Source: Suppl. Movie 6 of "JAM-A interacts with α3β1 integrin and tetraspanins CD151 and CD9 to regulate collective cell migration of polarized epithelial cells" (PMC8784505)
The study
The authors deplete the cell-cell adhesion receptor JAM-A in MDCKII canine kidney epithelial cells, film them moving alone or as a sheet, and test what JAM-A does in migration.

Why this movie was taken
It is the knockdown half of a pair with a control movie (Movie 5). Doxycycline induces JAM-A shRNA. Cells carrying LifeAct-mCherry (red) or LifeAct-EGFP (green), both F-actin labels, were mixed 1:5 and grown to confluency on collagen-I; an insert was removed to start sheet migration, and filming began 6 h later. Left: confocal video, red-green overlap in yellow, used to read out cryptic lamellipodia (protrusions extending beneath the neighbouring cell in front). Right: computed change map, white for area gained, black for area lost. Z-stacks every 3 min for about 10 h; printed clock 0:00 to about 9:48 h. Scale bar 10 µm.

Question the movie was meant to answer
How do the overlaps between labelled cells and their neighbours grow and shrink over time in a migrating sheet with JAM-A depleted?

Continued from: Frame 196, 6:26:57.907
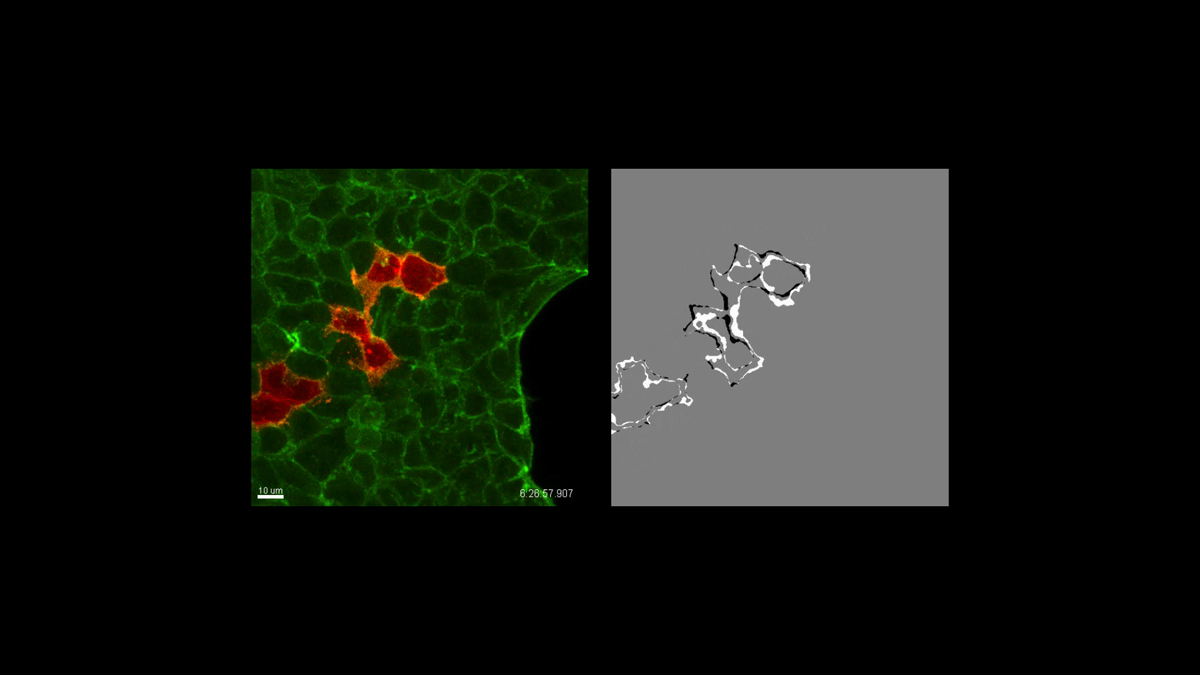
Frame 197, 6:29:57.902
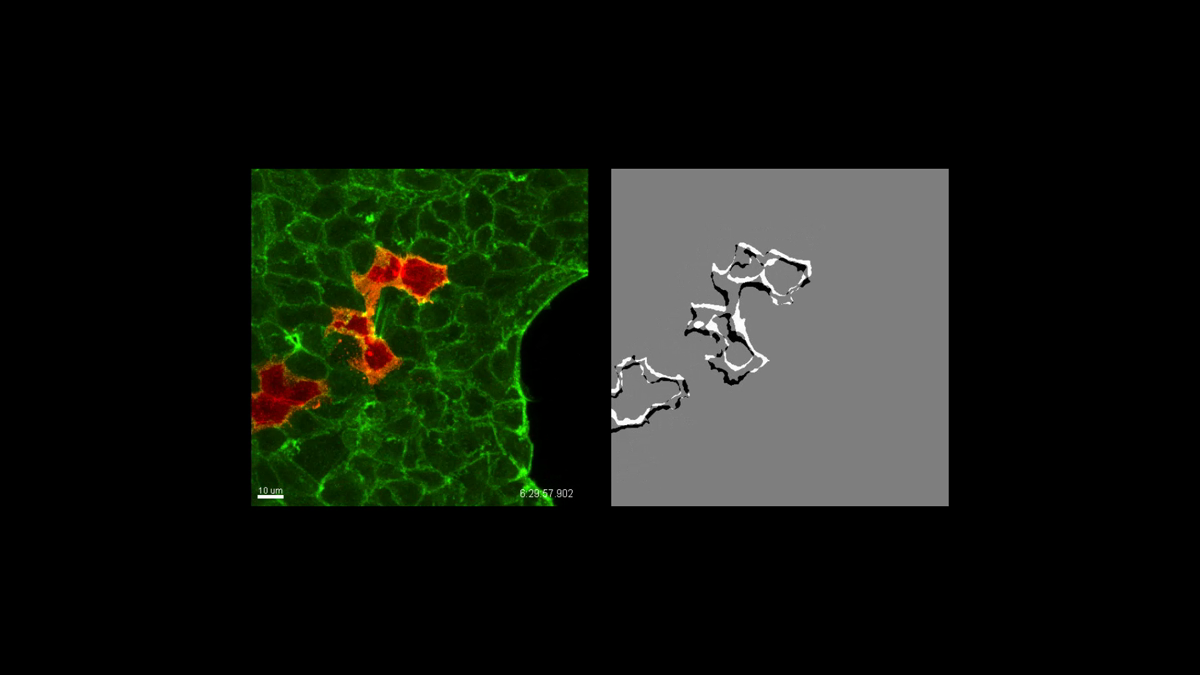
The new EGFP daughters stay paired and begin to lose their smooth, spherical outline. The lower lobe remains round, but the upper one is harder to follow, and irregular F-actin gathers around it and toward their contact. This could be cytokinesis finishing and a new junction assembling, or neighbours' actin closing in.

LifeAct-EGFP recovers across the field and the edge cable shines again without visible advance, so the earlier dimming was probably an imaging or focal change. The paired EGFP bundles beside the small cell's foot persist, running about 15 µm toward the mCherry daughters' waist, as expected of stress fibres bearing load there.

The foot keeps its contact and its full overlap. The nearer daughter's core narrows between wider overlap rims, though brighter EGFP may enlarge them. The EGFP-rich spot in the small cell blurs, but the overlap wedge around it still indents the core, so a neighbour probably still lies over or under that part of the cell. Gains and losses largely swap sides in every mCherry group, even the farthest-back pair, suggesting a shared shift rather than coordinated protrusion.

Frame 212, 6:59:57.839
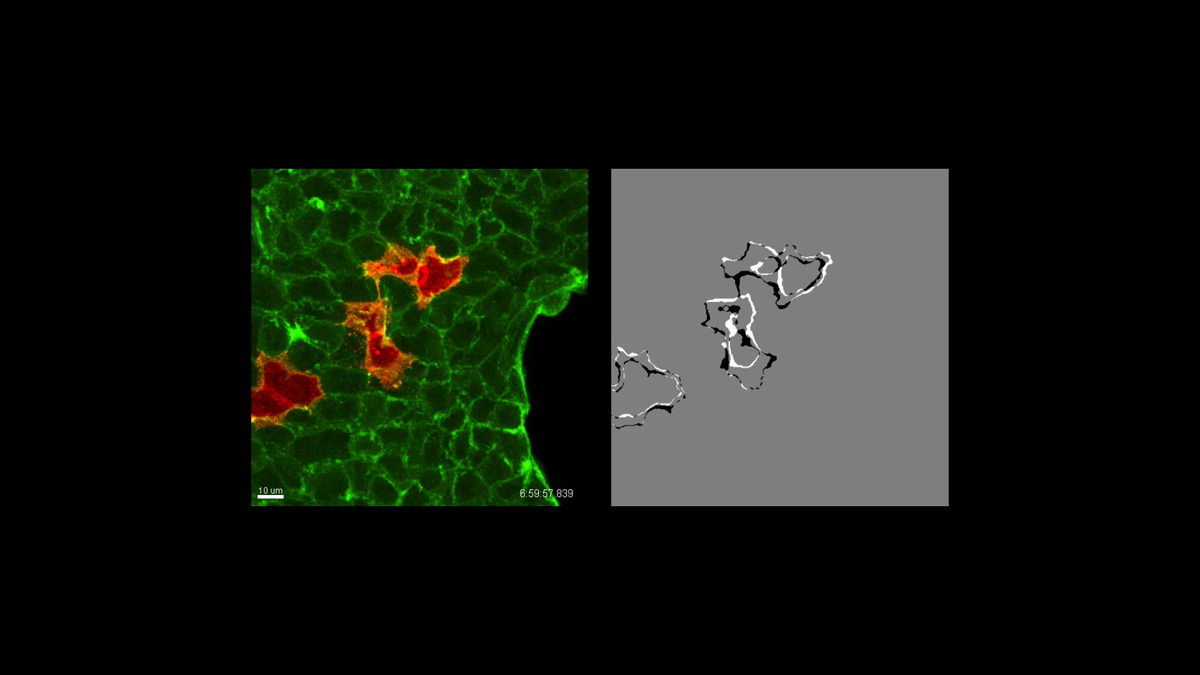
The small cell withdraws its cryptic-lamellipodium candidate: the foot narrows progressively and by 6:45 is a thread that still reaches the nearer daughter at 7:00. Protrusion has probably ceased there while adhesion at the tip holds. The cell's core shrinks as it stretches between this tether and the cell nearest the margin, which shifts about 6 µm forward with its core.

The daughters' waist broadens by 6:36 as their cores merge into one column, then partly narrows again. The nearer daughter keeps a broad overlap sheet away from the EGFP bundles, which now run along its opposite side.

Behind the chain, an EGFP F-actin ring closes by 6:45 into a bright, spiky knot, resembling the purse-string of cell extrusion, although no expelled cell is visible.

At the edge, an EGFP cell on the upper flank rounds up from about 6:48, with diffuse, speckled LifeAct, and by 7:00 bulges past the cable as a smooth dome about 8 µm deep. The cable stays stretched across its body, so the dome is more like a mitotic cell pushed out by its own rounding pressure than an Arp2/3-driven lamellipodium; MDCK cells rounding under confinement can escape it this way (PMC4696517). A large bleb remains possible. The bay's deepest part hardly moves.

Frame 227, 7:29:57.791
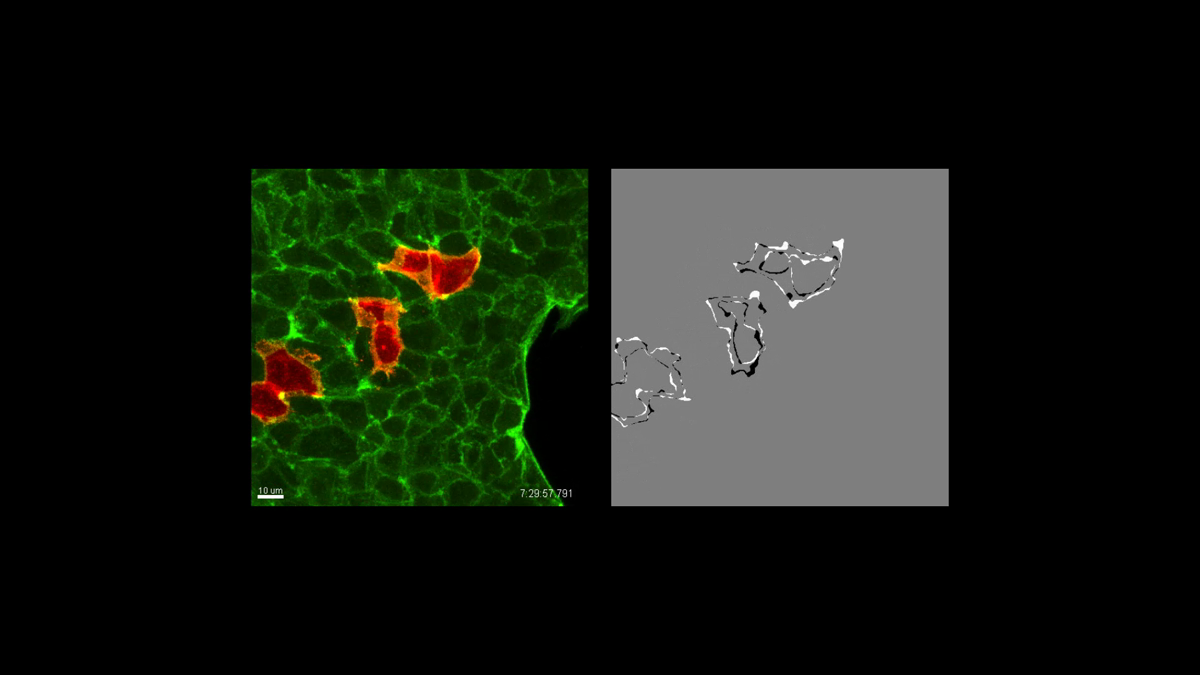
The small cell breaks its tether: the thread to the nearer daughter is gone by 7:06, so adhesion at its tip has probably failed. Its rear point then moves about 6 µm forward and its core fills out, while the adjoining cell nearest the margin extends a forward corner by roughly 5 µm after 7:21. Rear release may let this pair advance together.

The daughters stay joined, but the lower one's broad fringe shrinks to a few spikes, so overlap retreats as its core fills the cell. The EGFP bundles beside them fade by 7:15, after the tether is lost, consistent with reduced load.

A cleft opens between the farthest-back pair from 7:15, with a bright crescent of overlap at 7:21, probably a neighbour's protrusion wedging in. The front cell meanwhile grows a curled ruffle. The EGFP knot persists and similar foci appear nearby, weakening my extrusion suggestion.

The rounded edge cell probably divides. Its dome collapses into blebby ruffles at 7:09, and by 7:27 two round bodies of about 14 µm lie side by side there, with F-actin brightening between them where they meet the cable. Without a nuclear marker this is not certain. The bay barely advances, and F-actin gathers at its lower cable junction by 7:21.

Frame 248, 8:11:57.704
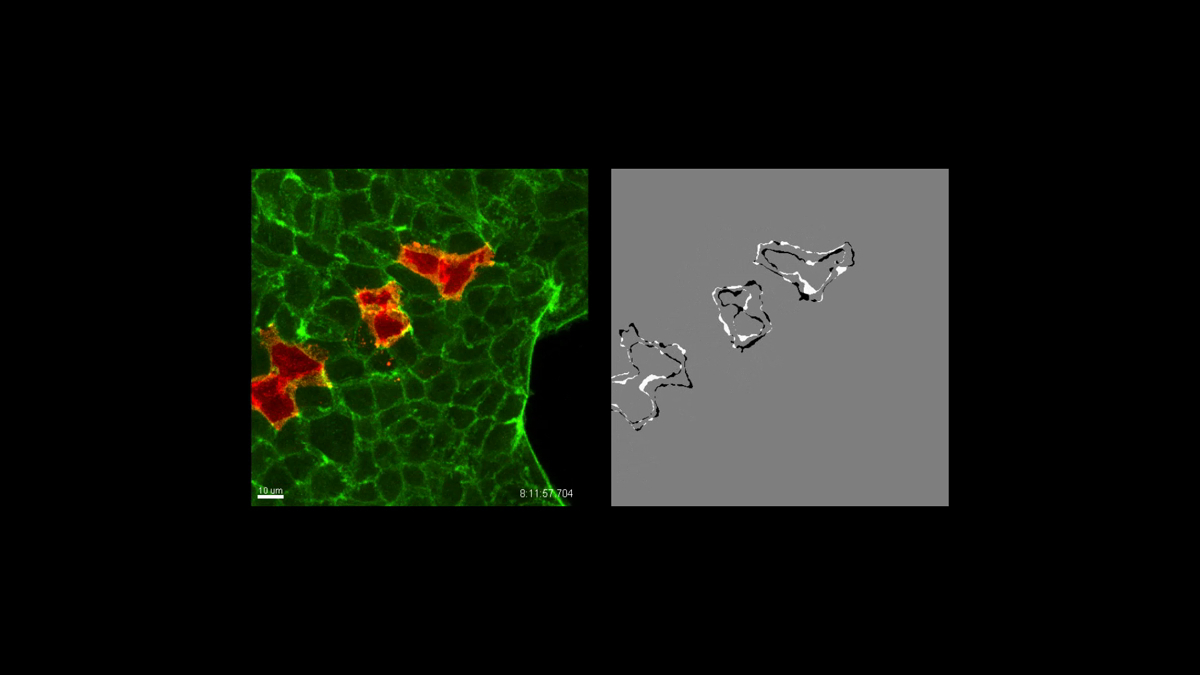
The joined daughters shorten and shift together toward the small cell, mostly parallel to the edge. The lower one withdraws its remaining spikes and its rear moves about 11 µm, leaving a bright mCherry speck that stays put after 7:56, probably a torn-off retraction fragment. This strengthens the earlier shed-membrane suggestion. From 7:44 a patchy overlap band separates their cores; because both carry mCherry, an EGFP neighbour has probably crossed their seam above or below.

The small cell's rear advances roughly 8 µm while its partner's front corner gains about 5 µm, supporting joint advance after tether release. Their cores join as the partner's side point extends briefly, then blunts.

In the farthest-back pair the bright overlap crescent is gone by 7:44 and the cores merge by 8:12, so any wedge was temporary. The curled ruffle gives way to pointed feet.

The bay advances by 1 µm or less. On its upper flank, the two rounded bodies flatten while F-actin bundles fan into a bright focus between them and the last ruffle smooths, so a junction is probably maturing under tension there and contractility dominates the edge again.

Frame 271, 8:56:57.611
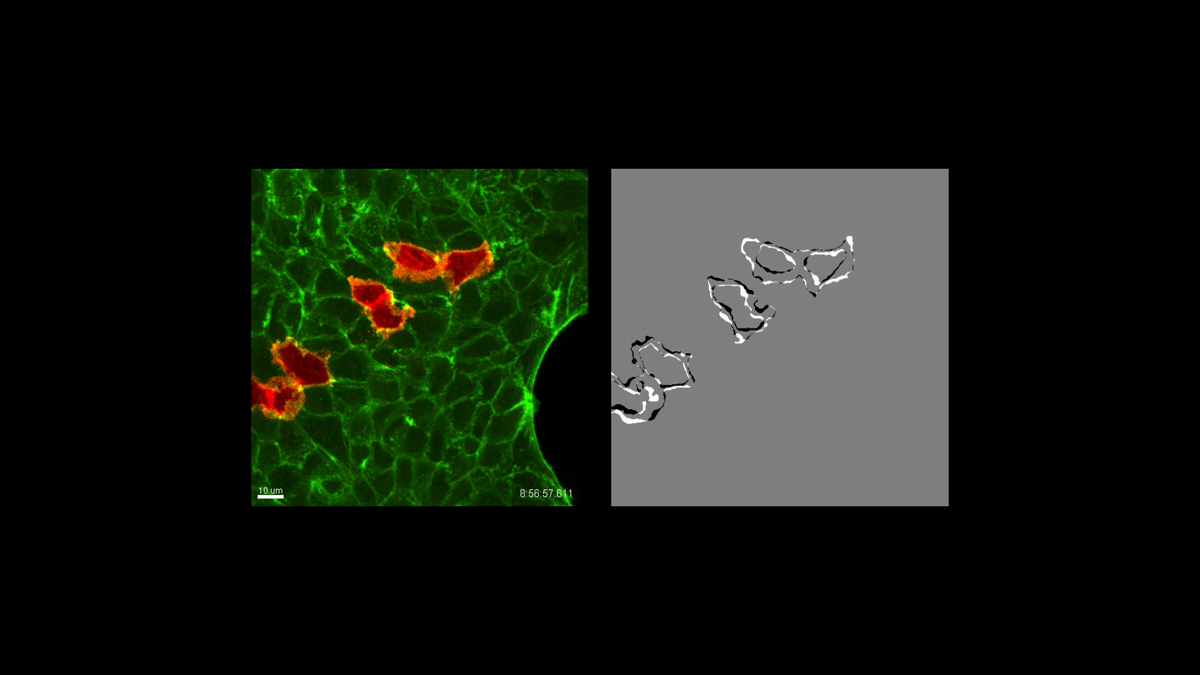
The farthest-back pair's rear cell rounds up while the other mCherry cells keep changing shape. Its lower edge lifts from about 8:33. By 8:57 it is nearly circular, its overlap-free core broken into patches, probably from early mitotic entry or squeezing by neighbours. Its growing overlap need not be cryptic lamellipodia. Its partner loses overlap as core fills its elongated body.

My joint-advance suggestion weakens: the small cell spreads a broad overlap about 6 µm rearward, while its partner barely advances. Their cores separate as the waist thins, so the pair pulls apart without losing contact.

The daughters lose the overlap band and rejoin cores by about 8:42, making that crossing temporary. The upper one sends a point rearward. The lower one curls a thin overlap hook around an EGFP-positive spot by 8:48, which opens to a notch, perhaps wrapping a neighbour's protrusion.

The bay's deepest part advances about 4 µm and the lower flank slightly more, rounding the cable-lined edge, consistent with line tension evening its curvature.

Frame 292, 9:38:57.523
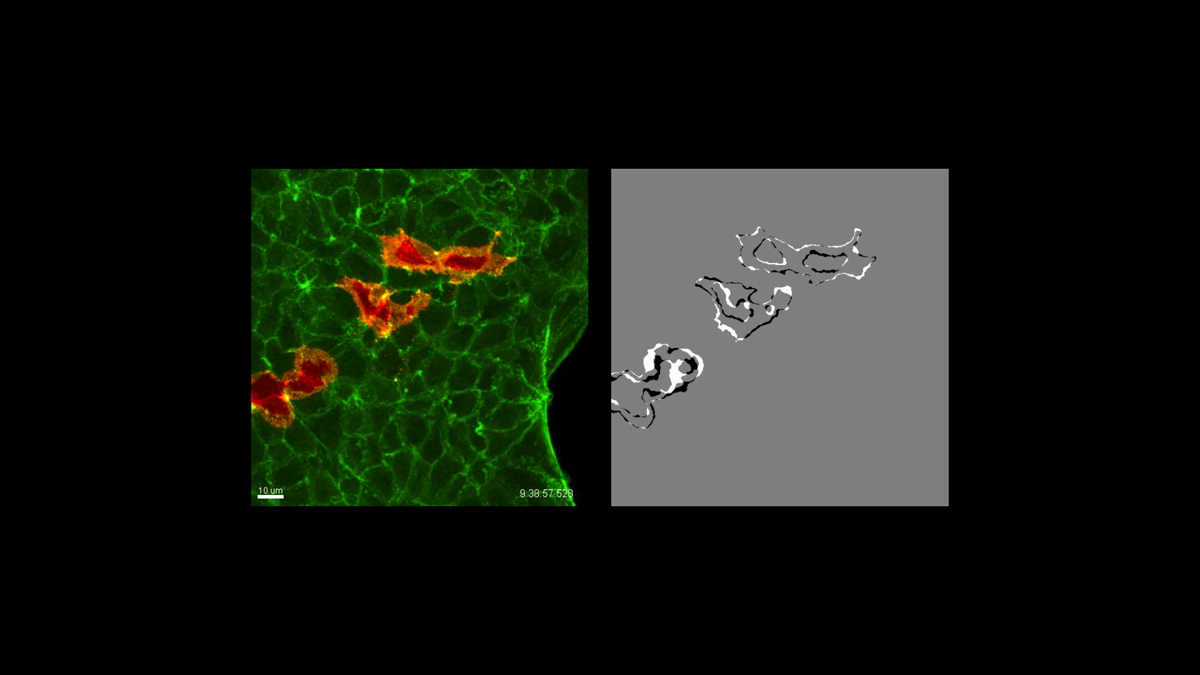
The farthest-back pair's rear cell divides, confirming the mitotic entry I suggested. A cleft forms at about 9:00, and by 9:09 a bright, narrow waist, probably the cleavage ring and then the new contact, separates two lobed bodies, one of them now lying between its sister and the partner cell. Both regain overlap-free core by about 9:30, so the division is productive and the extra overlap came from rounding. The partner then changes shape in turn: from 9:18 its angular front becomes a smooth dome toward the free edge and its core shrinks by 9:33. A broad cryptic lamellipodium is possible, but the even outline and shrinking core fit another mitotic rounding better.

The lower daughter's hook grows into a blunt overlapping arm, roughly 6 µm farther forward, while both daughters' cores narrow under spreading overlap. The cell nearest the margin pushes a point about 8 µm toward the edge, stretching its core but staying joined to the small cell.

An EGFP cell behind them bursts into a bright cluster of blebs at 9:15, shrinks, and by 9:39 is only a small knot where its neighbours meet, without a gap, probably apoptosis with extrusion.

At the edge, the upper flank spreads roughly 8 µm, leaving older cable bundles inside the sheet. The deepest point gains about 6 µm, and the bay sharpens into a notch with bundles fanning inward.

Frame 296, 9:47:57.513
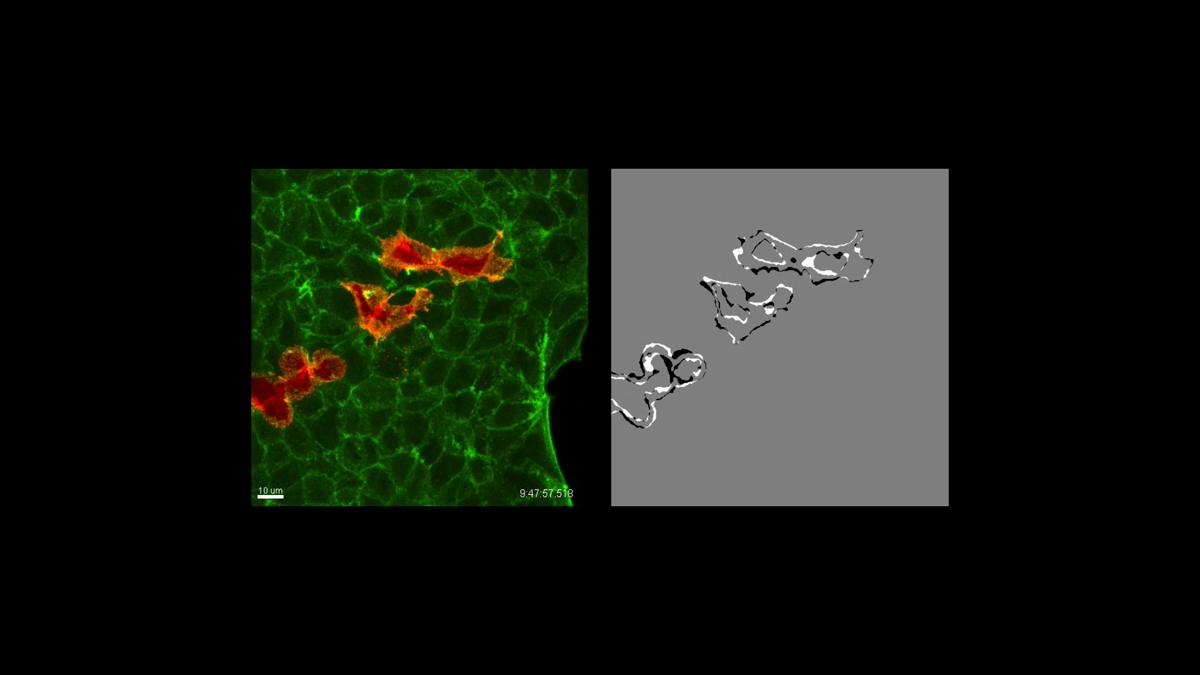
The partner cell of the farthest-back pair appears to divide, as its rounding suggested, about 40 min after the rear cell did. A cleft cuts into it by 9:42 and leaves two round lobes of about 12 µm by 9:48, probably pinched by an actomyosin ring, so the smooth front was rounding and not a cryptic lamellipodium. Large blebs are less likely, but the movie ends before the daughters respread. The lobes line up roughly toward the free edge and stay attached to the rear cell's new daughter, so the whole group holds together.

The lower daughter's blunt arm thins and becomes spiky, keeping its overlap without clear advance. The cell nearest the margin regains core on its rear side, so overlap retreats there while its point toward the edge holds.

At the edge, the upper flank pushes a lobe forward by roughly 6 µm while the cable-anchored deepest point stays put. Overlap thus remains local and reversible to the end.

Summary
In this JAM-A-depleted MDCKII sheet, cohesive migration combines a cable-lined free edge, probably under actomyosin tension, with followers that protrude among their neighbours. LifeAct shows the F-actin of both. The bay's deepest part advances about 45 µm in 9.8 h, in bursts, fastest between about 4:15 and 6:24. Lobes and ruffles repeatedly push out beside it and are later smoothed by cable.

Labelled followers reorient instead of keeping one front. The cell nearest the margin forms several arms by 1:12, one axis by 2:21, turns back by 4:15, becomes two-ended by 4:51, then creeps forward and ends well behind the edge. The small cell extends a foot to the compact cell's daughters by 6:12, which thins and breaks by 7:06. Divisions recur throughout: the deeper compact cell rounds at 2:42 and divides, an EGFP cell divides at 6:27, an edge cell bulges through the cable by 7:00 and probably divides by 7:27, and the farthest-back pair divide one after the other, at about 9:00 to 9:09 and, apparently, 9:42 to 9:48. An EGFP cell blebs at 9:15 and is cleared by about 9:39. The sheet absorbs these events without visible gaps.

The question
The movie answers partly. Overlaps grow and shrink locally over minutes to about an hour. At each map step, gains and losses are each about one sixth of the overlap area, so they nearly balance, and gains lie on average only about 1 µm nearer the edge than losses. The clearest cycle is the small cell's foot, which extends from 5:39, touches the nearer daughter at 6:12 (see 6:24) and is gone by 7:06 (absent at 7:30). The lower daughter's fringe also retreats by 7:30, then a new arm forms by 9:48. Two limits remain: projected overlap cannot show which cell lies underneath, and rounding, division or an EGFP neighbour sliding across alters it too, as at 2:42, 4:33 and 9:00. In the paired control movie relative turnover is similar, about 14 to 17% depending on how overlap is outlined. One movie each, with different labelled cells, cannot show whether JAM-A loss changes it.

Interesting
First, mitotic rounding mimics protrusion. Overlap-free core vanished on rounding at 2:42 and returned from 3:39; it broke up again in the rear cell by 8:57 and in its partner by 9:33, and both then cleaved. Overlap area may therefore partly report cell height and the cell cycle. In other work, MDCK cells that cannot round within confinement are pushed out of it (PMC4696517). I am fairly confident; a nuclear marker, with overlap measured only in basal z-slices, would test it.

Second, the small cell's foot lay beside parallel F-actin bundles in an EGFP neighbour from about 6:18, which faded by 7:15, soon after the tether broke. Neighbours may share mechanical load with a cryptic protrusion, but this is one coincidence and confidence is low. Traction microscopy with paxillin imaging, or cutting the foot by laser, would test it.

Third, the bay's deepest part stalls as a notch, then advances and rounds, with F-actin bundles fanning into the sheet. This may be tension loading and releasing at a cable anchor. Confidence is moderate for the pattern, low for the mechanism. Cable ablation with recoil measurement, a myosin reporter, and matched controls would test it.

